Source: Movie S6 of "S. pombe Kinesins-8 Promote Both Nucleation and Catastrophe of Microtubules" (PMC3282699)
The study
The authors test how Klp5 and Klp6 act on microtubules, using purified proteins and live imaging of Schizosaccharomyces pombe cells that are wild type or lack klp5 or klp6.

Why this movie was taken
It belongs to the live-cell part, which follows interphase microtubules in the deletion strains. It shows a klp6 deletion cell expressing GFP fused to α2 tubulin (atb2), so microtubules appear bright on a grey cell background. Single greyscale panel, fluorescence microscopy at 25°C. By the methods, each frame is a maximum projection of 8 planes 0.6 µm apart. The caption gives one frame per 4 s, but the printed clock runs from 0 to 544 s over 69 frames, about 8 s per frame; which is right is unclear. The caption gives a pixel size of 0.107 µm, but the file may have been rescaled, and the length of the white scale bar is not stated.

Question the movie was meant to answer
How are microtubules arranged in a cell without Klp6, and how do they change in length and position over time?

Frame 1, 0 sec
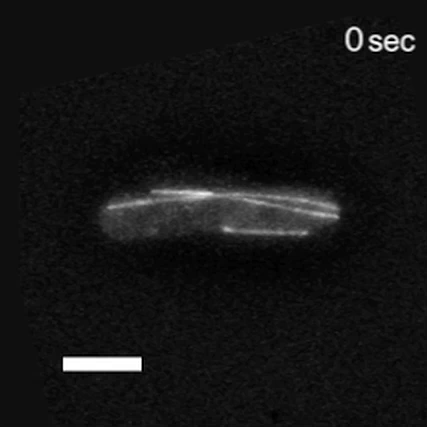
This rod-shaped fission yeast cell is in interphase: GFP-Atb2 marks long cytoplasmic microtubules along its axis and no spindle, over a haze that is probably mostly unpolymerised tubulin. In wild-type cells, a few bundles are built from antiparallel microtubules whose minus ends overlap near the nucleus and whose plus ends point toward the cell tips. Plus ends grow to a tip, pause, then undergo catastrophe and shrink back toward the overlap, which helps centre the nucleus and deliver polarity factors. Klp5 and Klp6 work together as a plus-end-directed kinesin-8 that is thought to promote catastrophe at cell ends. Without Klp6, the question is whether plus ends still stop and shrink on time, or persist and overgrow.

At this moment, the array is long and lopsided. Along one side, microtubules span almost the whole cell: two reach one tip, one comes close to the other, and a further end stops well short of that second tip. The brightest stretch, near mid-cell, probably holds several overlapping microtubules, although projection could superimpose separate ones. Along the opposite side, a shorter microtubule or bundle runs from mid-cell toward the first tip without reaching it. None visibly curls around a tip, and one frame cannot show which ends are growing.

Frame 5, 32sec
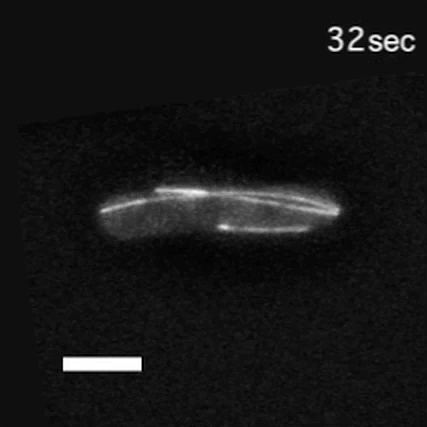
The plus ends at the first tip persist rather than shrink. Both microtubules still touch that tip after 32 s, and their ends have drawn together until they nearly meet. The upper end has probably slid along the curved cortex, perhaps because continued growth bends the microtubule, although the pair could simply have pivoted. Dwelling is what weakened catastrophe without Klp6 would predict, but wild-type plus ends also pause at tips, so 32 s is too short to tell.

At the second tip, the nearby end closes its small gap, mostly within the first 8 s, and then stays. The shorter end beside it creeps forward until 24 s, then pulls back by the current frame. This may be the start of a catastrophe, so losing Klp6 need not abolish shrinkage, but it rests on a single frame.

The opposite microtubule or bundle lengthens slightly at most. Its brighter mid-cell end may be a short overlap or nucleation site.

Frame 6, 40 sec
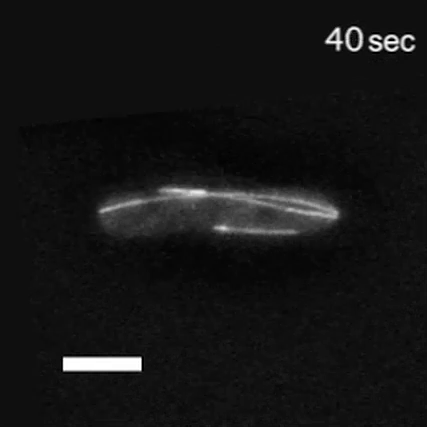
Shrinkage begins on the opposite side of the cell: the short microtubule or bundle, which had been steady or barely growing, loses length at the end facing the first tip. Its brighter mid-cell end stays in place or slides slightly away from that tip, so sliding alone cannot explain the retreat. The simplest reading is depolymerisation from a plus end after catastrophe, with the brighter end probably marking an overlap or nucleation site. This end had not visibly reached the tip, so some catastrophe away from the cell end appears possible without Klp6, although one interval leaves this provisional.

The shorter end near the second tip pulls back a little further, giving modest support to the earlier suspicion of shrinkage there. The tip-contacting ends behave differently: both still meet at the first tip and one still reaches the second, consistent with prolonged dwelling but still not distinguishable from an ordinary pause.

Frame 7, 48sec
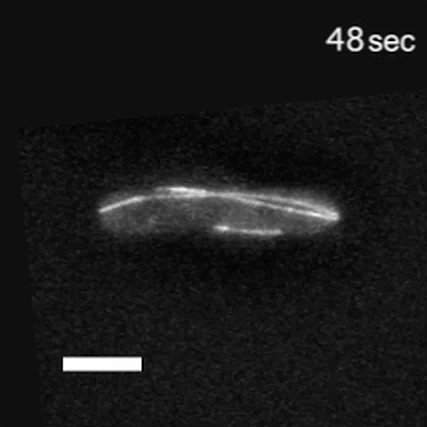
The short microtubule or bundle on the opposite side keeps depolymerising, which makes catastrophe the firm reading of the earlier retreat. The end facing the first tip loses roughly a fifth of the remaining length, while the bright mid-cell end hardly moves. That end therefore probably holds a stable overlap or nucleation site. The lost length is about 6–7% of the cell's length in one interval, which suggests fast shrinkage of the kind expected from a plus end that has lost its GTP cap. Without Klp6, this microtubule can still switch to shrinkage and keep shrinking before reaching a tip.

The shorter end near the second tip does not continue its pullback. It stays about level or edges forward, so the earlier suspicion of catastrophe there is weakened. The brightest overlap beside it shifts toward that end, perhaps through sliding or changed superposition.

The tip-contacting ends still dwell at both tips, now for most of the 48 s.

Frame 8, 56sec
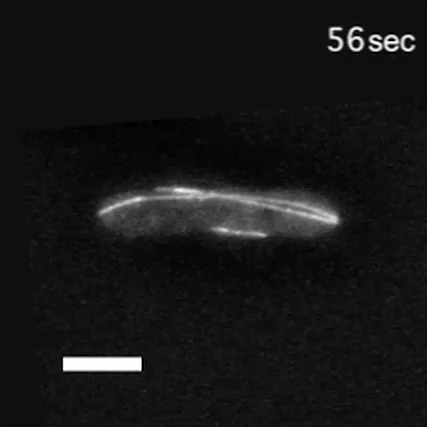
The short microtubule or bundle keeps depolymerising at a nearly steady pace, with no sign of rescue. Its end facing the first tip has lost ground for a third interval, again by about 6% of the cell's length. At its other end, the mid-cell bright region stays almost in place, drifting at most slightly away from that tip. Uninterrupted loss fits a plus end without its GTP cap. Rescue in fission yeast is known to depend largely on the CLASP Cls1, which crosslinkers recruit to overlap zones (PMC9018073), so shrinkage may well stop if it reaches the bright region, provided that region is an overlap.

The upper array, held at both tips, is bowing. Its height above a line joining the two tip contacts has risen from about 8% of the cell's length at 0 s to 10–11% now, although the cell outline has not become more curved. The end at the second tip also slides across the end cortex, away from the side where the array lies. Both changes fit plus ends that keep growing while they touch the cortex, so the microtubules bend under compression instead of shortening. The shorter end near the second tip holds its position. Catastrophe has therefore struck one end while its tip-contacting neighbours persist and probably still grow.

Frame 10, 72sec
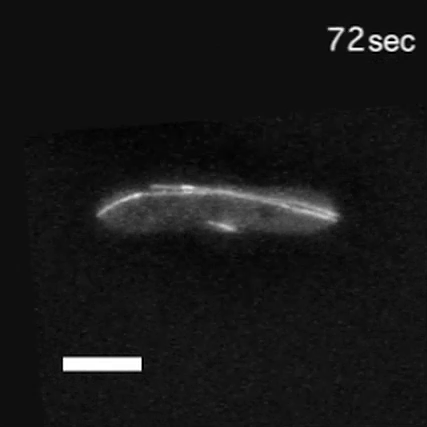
The opposite-side microtubule or bundle depolymerises almost down to its bright mid-cell region, leaving about half the length it had at 56 s and under a third of its original length. Loss continues at roughly 5–8% of the cell's length per interval, without rescue. The strongest GFP-Atb2 signal now lies beside the shrinking end, so depolymerisation may have reached the suspected overlap; whether it stops there is the test of Cls1-type rescue. The stub also tilts, its far end swinging inward, perhaps because a short remnant pivots more easily on its attachment, possibly at the nuclear envelope.

The upper array keeps bowing, to about 11% of the cell's length, and the end at the second tip slides further across the end cortex, as expected if ends at both tips still add tubulin. The brightest mid-cell overlap narrows to about half its extent, so one of the bundled microtubules may be shortening inside the bundle or sliding along its partner. The shorter end near the second tip creeps forward by 1–2%, through growth or because the array is being pushed that way. The two microtubules reaching the first tip lie closer together along their length, through bundling or a change in viewing angle. Ends still dwell at both tips after 72 s by the clock: persistent, but not clearly beyond an ordinary wild-type pause.

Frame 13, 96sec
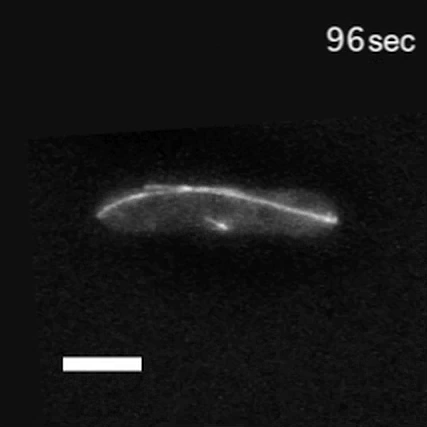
Shrinkage of the opposite-side microtubule nearly stops once it reaches its bright region. The end facing the first tip loses only about 2% of the cell's length in the next 8 s, then even less, leaving a stub with its strongest GFP-Atb2 signal at that end. This supports a stabilised overlap, perhaps held by Cls1, but the stub has not regrown, so this is a halt rather than a demonstrated rescue.

The ends at the first tip are probably still growing rather than paused. Uneven patches of GFP-Atb2 along the microtubules behind that tip move toward the second tip by roughly 0.5% of the cell's length per 8 s, while the ends stay at the cortex. Such patches report the microtubule wall being pushed back by growth into the cell end (PMC6216294). The shorter end near the second tip gains another 2–3%, close to the pace of the patches, so much of its advance is probably transport of the whole array and not its own growth. The bow of the array reaches about 12% of the cell's length.

The two microtubules at the first tip come together from mid-cell outward until they look like one, with only a tiny fork at the tip. Both ends were still there 8 s earlier, so lateral bundling or alignment in projection fits better than loss of one. Contact at both tips continues to 96 s.

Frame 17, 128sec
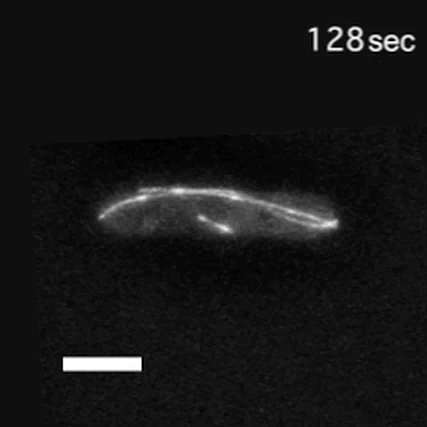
Growth resumes in the opposite-side remnant, turning the earlier halt into a probable rescue. It lengthens to about 15–16% of the cell's length, mainly at the end facing the second tip and slightly at the end that had been shrinking. Extension both ways fits antiparallel microtubules growing from a stabilised overlap, although new nucleation, sliding or tilting into the projection could contribute.

The two microtubules at the first tip separate again from about 112 s, confirming that neither had shrunk away, and making a stable bundle along their whole length unlikely. One now bows inward while both still meet at the tip. Patches of GFP-Atb2 behind the tip keep moving toward the second tip, by about 0.5% of the cell's length per 8 s, so buckling under continued growth against the cell end is the likelier reading, although rotation of the pair could also open the gap.

The whole array stays bowed by about 12% of the cell's length between its two tip contacts. The shorter end near the second tip moves on by about 2%, no faster than the patches, so it is probably carried. Contact at both tips continues to 128 s by the clock, strengthening the case for delayed catastrophe without Klp6, though if frames were really 4 s apart the dwell would be only half as long.

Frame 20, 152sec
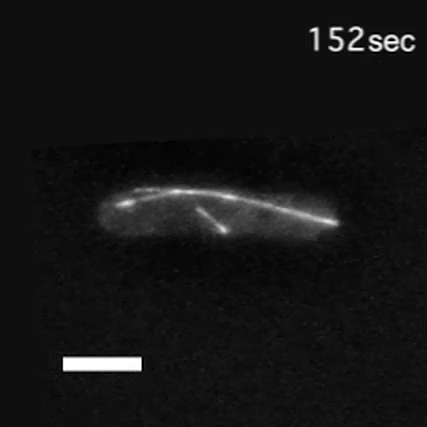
The end at the second tip finally gives way, and the array springs straighter. The end still touches that tip at 136 s, snaps back across the end cortex toward the upper side at 144 s, then retreats by about 5–6% of the cell's length over the next 8 s. The bow of the array falls with it, from about 12% of the cell's length to 8%, so the microtubules had been held under compression between the two tips. The pace of retreat matches the earlier shrinkage, so catastrophe after a long dwell is likely, although slipping off the cortex may have come first. Delayed catastrophe without Klp6 therefore need not mean none. A bright stretch now near this end moved tipward as the end retreated, perhaps a second microtubule carried or growing along the first. The shorter end nearby gains roughly 2%, again near the pace at which the array is moving.

The pair at the first tip merges into one line between 136 and 144 s, too quickly for one to have shrunk away. Release at the second tip probably straightened the bow, although the pair also aligned earlier without such a release.

The opposite remnant tilts more steeply but hardly lengthens, so its regrowth has slowed or stalled.

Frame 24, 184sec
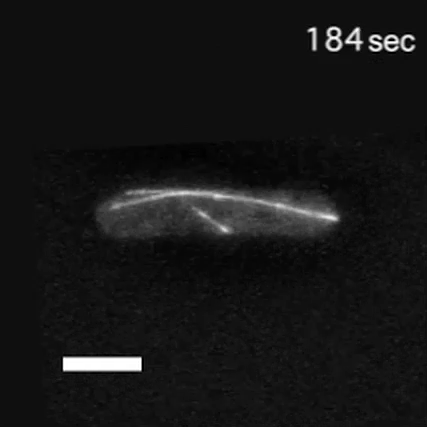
The apparent catastrophe at the second tip does not play out as continued visible retreat. The leading end there stalls slightly farther back by 160–168 s, then advances again by roughly 3% of the cell's length by 184 s, still short of the tip. The bright stretch near this end fades by 168 s, leaving a dimmer filament. Probably the old microtubule kept depolymerising along a neighbour and its loss was masked by that neighbour, whose plus end now leads. Rescue of the original microtubule would look similar. The shorter end beside it also moves 3–4% tipward. Patches of GFP-Atb2 nearer the first tip move the same way by about 0.5% per 8 s, so roughly half of both advances is probably transport of the array, pushed by growth at the first tip, and the rest growth of the ends themselves.

The opposite-side remnant has not stalled for good, as I suggested at 152 s: it lengthens from about 16% to 18%, mostly at its inner end, consistent with plus ends growing from an overlap.

The microtubules at the first tip stay aligned and in contact through 184 s by the clock, which strengthens the case for delayed catastrophe without Klp6. Because their walls are still being pushed inward, these ends are dwelling while they grow.

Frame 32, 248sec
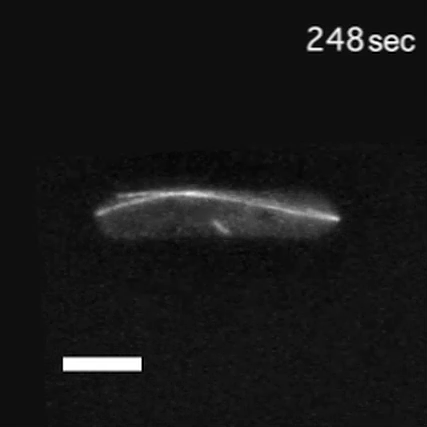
The opposite-side remnant undergoes a second catastrophe, this time at the inner end that had regrown. It holds its length until 208 s, then falls from about 18% to 7–8% of the cell's length by 224 s, matching the pace of the first collapse. Loss stops near the bright region again and the stub barely changes by 248 s, strengthening the case for a stabilised overlap that halts depolymerisation. So without Klp6, catastrophe away from cell ends still occurs, probably promoted by other factors or spontaneous cap loss.

In the upper array, the leading end regains the second tip, advancing slowly and touching it by about 240 s. The shorter end moves 3–4% beside it. Patches along the array are carried toward the second tip by a similar distance, so the shorter end need not have grown, whereas the leading end advances farther and probably did. Once both tips are in contact, the array starts to bow again, to about 9% of the cell's length.

At the first tip, the pair stays in contact. Its end swings sideways along the cortex at 208 s and returns by 224 s, perhaps sliding under growth-driven compression, though pivoting could do the same. This contact has now lasted 248 s by the clock, supporting delayed catastrophe there.

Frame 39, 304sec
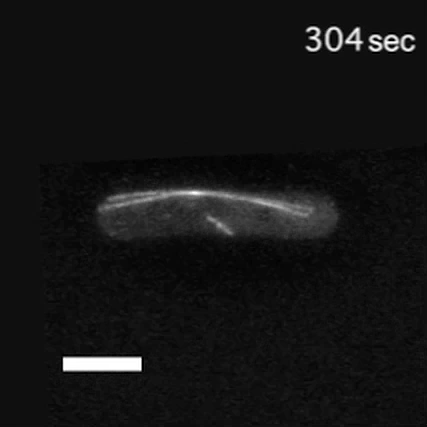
Catastrophe finally comes at the first tip. Both microtubules keep contact until 288 s, bowing apart again at 264–272 s, then both ends leave by 296 s and retreat about 11–13% of the cell's length by 304 s. This matches the earlier shrinkage pace. The mid-cell overlap does not shift toward the second tip, so depolymerisation fits better than sliding. The bow of the whole array had climbed back to about 10% of the cell's length and drops to 7% at release, so these ends too were growing against the cortex before they failed. Near-synchronous loss suggests a shared trigger, perhaps this compression, though coincidence is possible. Klp6 loss therefore probably delays rather than prevents catastrophe at this tip: dwell was at least 288 s by the clock (half that if frames are 4 s apart), whereas wild-type dwells measured with GFP-Atb2 average about 0.9 min (PMC4154295).

At the second tip, the longer end stays in contact and shifts toward the upper side after the release, as compression relaxes. The shorter end is carried 3–4% tipward, at about the array's own pace, and stops moving that way once the first-tip ends let go. The opposite remnant regrows from about 7% to 12%, mainly at its inner end: a second probable rescue near the bright region.

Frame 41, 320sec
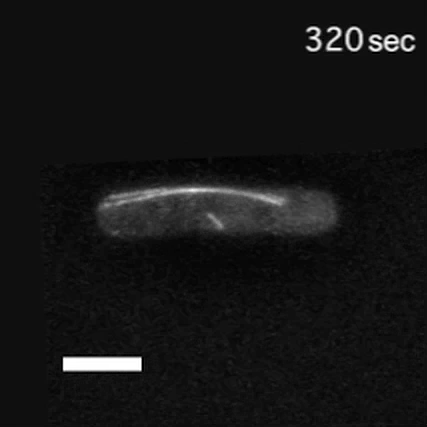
Depolymerisation continues in both microtubules released from the first tip, which confirms catastrophe there rather than a brief detachment. Their ends retreat together by another 5–6% of the cell's length in each 8 s step, the pace of the earlier collapses, with no pause or rescue. Patches in the rest of the array no longer creep toward the second tip. They now move slowly toward the first, by somewhat under 1% per interval, so sliding runs against the retreat and cannot explain it. The reversal fits the end still touching the second tip: its growth now pushes the array back, unopposed from the other side. The two retreating ends remain within 1–3% of each other, so once shrinkage starts without Klp6 it runs at similar speed in neighbours; whether they share a trigger remains open. If Cls1 protects the overlap, shrinkage should halt near it.

At the second tip, the longer end keeps contact and the shorter one recedes only slightly with the array, so catastrophe is confined to one side.

The opposite-side remnant shortens again, from about 12% to 7–8%, this time mainly at its end facing the first tip, back toward the bright region. Depolymerisation is likely, though tilting out of the projection plane could contribute.

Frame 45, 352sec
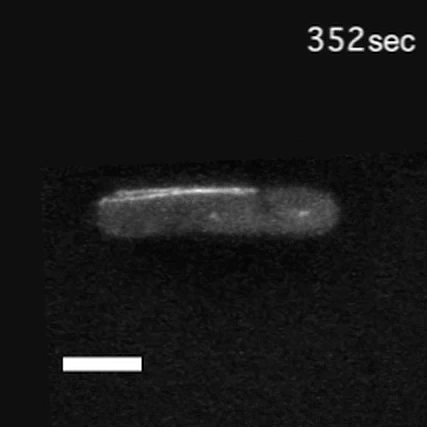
The released microtubules keep depolymerising from the first tip, but more slowly. Their leading ends lose about 11–12% of the cell's length over 32 s, or roughly 3% per interval instead of 5–6%. Part of that slowing is only apparent, because the array itself is still moving toward the first tip by somewhat under 1% per interval. Depolymerisation may also be entering an overlap that Cls1 protects, although it has not halted. At 336 s a faint strand splays inward from the end. A separate spot then appears deeper in the cell at 344 s and is brighter and closer to the first tip by 352 s. This could be a fragment shed from the bundle and drifting tipward, or new nucleation. The array also straightens, as expected if shortening relieves bending.

At the second tip, the longer end still keeps contact, and its growth probably drives this movement. The shorter end moves only slightly toward the first tip, about as far as the array.

The opposite remnant collapses to a dot by 336 s and fades by 352 s, so the bright region I called a stabilised overlap is not permanently protected. A nucleation site or short seed may remain; tilting toward the viewer explains the fading less well.

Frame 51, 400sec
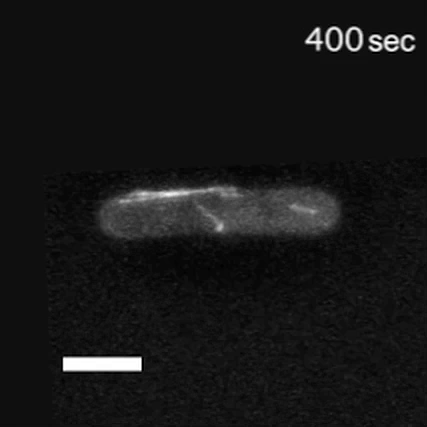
The second tip now loses its contact too. From 368 s the last part of the longer microtubule, about 5–6% of the cell's length, brightens and looks almost separate from the rest. By 384 s it lies steeply across the end cortex, then it is gone by 400 s. Growth against the cortex may have bent or broken this piece before it depolymerised, although a simple catastrophe is also possible. Contact had lasted roughly 144 s by the clock since about 240 s, again fitting delayed rather than abolished catastrophe.

Depolymerisation from the first-tip side does not stop at the overlap. Dim, splayed strands still reach almost as far as the ends did at 368 s, so some polymer is stable there. But the bright, multi-microtubule part of the bundle recedes behind them by about 22% of the cell's length between 368 and 400 s, on average the pace of the earlier collapses. At least one microtubule therefore keeps shrinking inside the bundle, along neighbours that persist.

The faint mid-cell dot regrows into an oblique microtubule or bundle of about 14% of the cell's length, extending both ways and brightest near the far cortex. A surviving seed or nucleation site is likely, although fresh nucleation at the same place is possible. The spot near the first tip also elongates, to about 11%, so an inert fragment is now unlikely: it is probably a free, growing microtubule, nucleated there or seeded by a shed piece.

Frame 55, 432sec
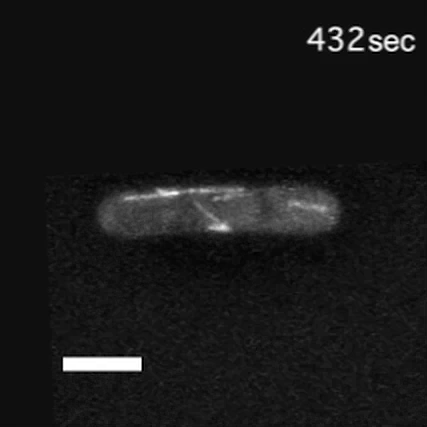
The upper array thins from both sides. The shorter end facing the second tip pulls back by roughly 10% of the cell's length, most of it after 416 s at near-catastrophe pace, a probable catastrophe without visible tip contact. The brightest, overlapping part of the bundle also recedes on its first-tip side, pausing until 416 s and then losing another 5–6%, so shrinking microtubules now eat into the overlap from both directions. The longer end beside the shorter one moves back only about 2% over 32 s, no more than the array's own slow drift toward the first tip, so it may not be shrinking at all. The two splayed ends toward the first tip gain 2–3%, which the same drift could largely explain, so rescue there is uncertain. The inner strand now looks detached from the bundle, so it may be a separate short microtubule rather than a simple fork.

The free microtubule near the first tip grows from about 11% to 16%. Almost all the gain is at its tipward end while the inner end stays put, which fits a plus end facing the tip and a stable minus end.

At the cortical end of the oblique mid-cell microtubule, a bright wedge spreads along the cell side. Probably a second microtubule is growing there, by new nucleation or by splaying from a small bundle.

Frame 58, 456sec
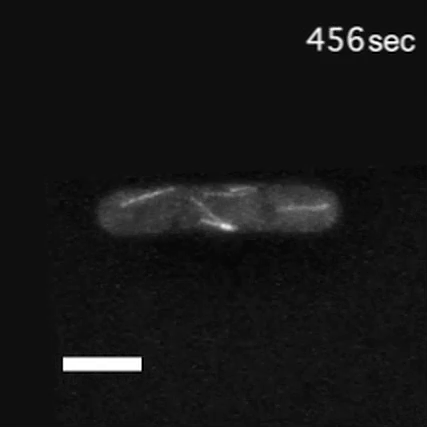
The long upper array comes apart as depolymerisation finishes running through its former overlap. By 440 s the overlap has shrunk to a short bright patch, joined to the filaments nearer the first tip only by a dim strand. By 448 s that strand is gone and a gap opens near mid-cell, leaving one filament on the second-tip side and two short, staggered ones toward the first tip. The gap then widens: the second-tip filament's inner end loses about 5–6% of the cell's length in 8 s, at catastrophe pace, while the upper short filament loses its inner part as its outer end advances about 3%. Because the bright overlap had been receding step by step, end-on depolymerisation explains most of this. The dim link vanishes within one interval, though, so breakage could have contributed. Any protection of this overlap by Cls1 evidently did not hold the array together.

The free microtubule near the first tip grows from about 16% to 21%, now mainly at its inner end. That corrects my stable-minus-end reading: a plus end probably lies there, perhaps on an antiparallel partner.

The wedge at the far cortex resolves into a second filament, lengthening from about 9% to 15% and sharing a bright end with the oblique one. Without Klp6, polymer is thus being redistributed into several short arrays.

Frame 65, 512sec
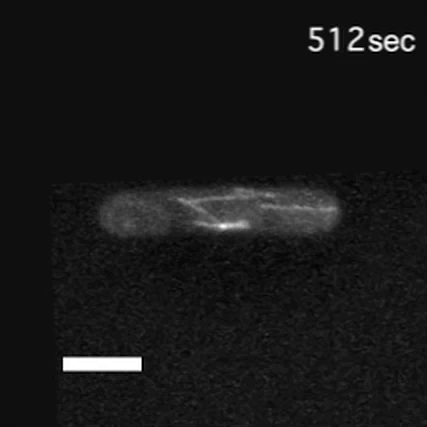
The filament left on the second-tip side depolymerises completely, while the other arrays grow. Its inner end keeps receding at catastrophe pace; by 472 s the remnant has also shifted and tilted toward the second tip, as expected if it is no longer anchored. Only a steep stub remains at 480 s, and it has all but vanished by 496 s, so no protected overlap or seed stopped this loss.

The free array near the first tip lengthens from about 21% to 32% of the cell's length at both ends and touches that tip by about 504 s, supporting two outward-facing plus ends. The upper short filaments also extend both ways, gaining about 11% toward mid-cell and 7% toward the first tip. One meets the oblique filament's end, perhaps only in projection. The far-cortex filament grows from about 15% to 22%, extending past the bright region, which suggests antiparallel growth from an overlap. Released tubulin may feed this regrowth. Without Klp6, the cell thus still rebuilds long arrays from separate sites.

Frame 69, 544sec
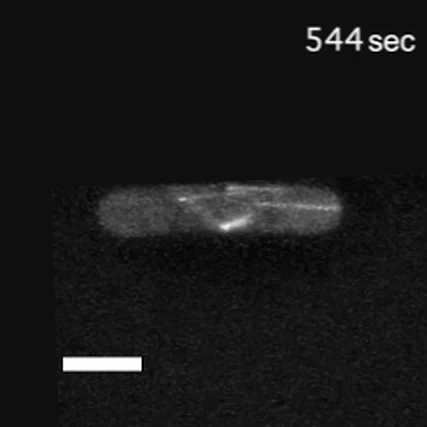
The array near the far cortex suffers another catastrophe. Its arm facing the second tip loses about 10% of the cell's length by 528 s, at the earlier collapse pace, and stops at the bright region. The remaining part then pivots inward at its other end, as after earlier losses. The oblique filament dims along its length at 544 s, but only in this last frame, so loss of one bundled microtubule or a tilt out of focus cannot be separated from a passing dip.

Elsewhere polymer persists. The upper cortical filament gains about 4–5% toward the first tip and a little inward, then levels off. The free array keeps its first-tip contact for about 40 s by the clock, with no curling. The second-tip third stays nearly empty except for a brief speck, perhaps a remnant or failed seed.

Overall, without Klp6 this cell keeps long microtubules whose ends go on growing while they dwell at the tips, yet still undergo catastrophe and regrowth. Delayed, not abolished, catastrophe remains the best reading, but one cell and an uncertain frame interval cannot prove it.

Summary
Interphase fission yeast microtubules grow plus-end-out from antiparallel overlaps, pause at cell tips, then undergo catastrophe. Klp5/Klp6 is thought to promote that switch. In this cell without Klp6, a long upper array initially spans almost the whole cell. One end touches the second tip by 8–136 s and again from about 240 to 384 s, and two touch the first tip until 288 s. These ends keep growing as they dwell: patches of GFP-Atb2 move inward from the first tip while the ends stay there, and the array bows from about 8% to 12% of the cell's length by 96 s, springing straighter at each release (144–152 and 296 s). Meanwhile a shorter opposite array collapses from 40 s without reaching a tip, regrows by 128 s, and collapses again by 224 s. Both first-tip ends release by 296 s and depolymerise, and the array then drifts back toward that tip. Second-tip contact is lost by 400 s. Shrinkage runs through the mid-cell overlap (368–440 s), the upper array splits by 448 s, and its second-tip part disappears by 496 s. New or surviving short arrays grow at separate places, one contacting the first tip by 504 s. By 544 s, the cell has several shorter arrays and almost no polymer in its second-tip third. Shrinkage is abrupt; growth is slower.

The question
The movie partly answers it. Without Klp6, this cell first carries long, axial, lopsided arrays (0–184 s), then several shorter, staggered or oblique ones (400–544 s). Tip contacts last up to at least 288 s by the clock, against about 0.9 min on average in published wild-type cells (PMC4154295). In the paper's wild-type movie, two contacts I could follow lasted about 20 s and at least 84 s; in its other klp6 deletion cell, one exceeded 180 s. Ends still undergo catastrophe (40–72, 296–320 and 384–400 s) and some regrow (104–128, 352–400 s). Positions change through growth and shrinkage at ends, and also because growth against one tip pushes the whole array toward the other: toward the second tip until 288 s, then back toward the first. Bowing and pivoting add to this. No end curls fully around a tip, although one piece lies steeply across the second tip at 376–384 s. Delayed, not abolished, catastrophe is the best reading. One cell and a possibly twofold error in timing mean that Klp6's effect cannot be measured here, although the printed clock is probably the better guide, since the same 4 s caption also misses a change of interval shown by the klp5 deletion movie's clock. Projection hides individual microtubules.

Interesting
1. The opposite array repeatedly shrinks to one mid-cell region and regrows, even after fading to a dot (72–128, 224–304, 336–400 s). A long-lived seed or nucleation site, perhaps at the nuclear envelope, seems likely; I am moderately confident. Two-colour imaging with Alp4, Ase1 or Cls1 and a nuclear-envelope marker would separate a nucleation complex from a stabilised overlap.

2. A spot near the first tip, following depolymerisation there, becomes a free array reaching 32% of cell length (344–512 s). It could be a shed fragment acting as a seed or fresh nucleation away from the nucleus. That it grows is clear, its origin is not. Faster imaging with marked GFP-Atb2 and Mto1 or Alp4 could decide.

3. Dwelling ends grow into the cortex for minutes, and two neighbours then leave the first tip within one frame interval and shrink in step (8–320 s). I am fairly confident of the growth, from the inward-moving patches and the bow. That compression finally triggers the paired catastrophe is only a guess from one event. Photobleached marks on dwelling microtubules, and counts of paired catastrophes against chance in many wild-type and deletion cells, would test both.

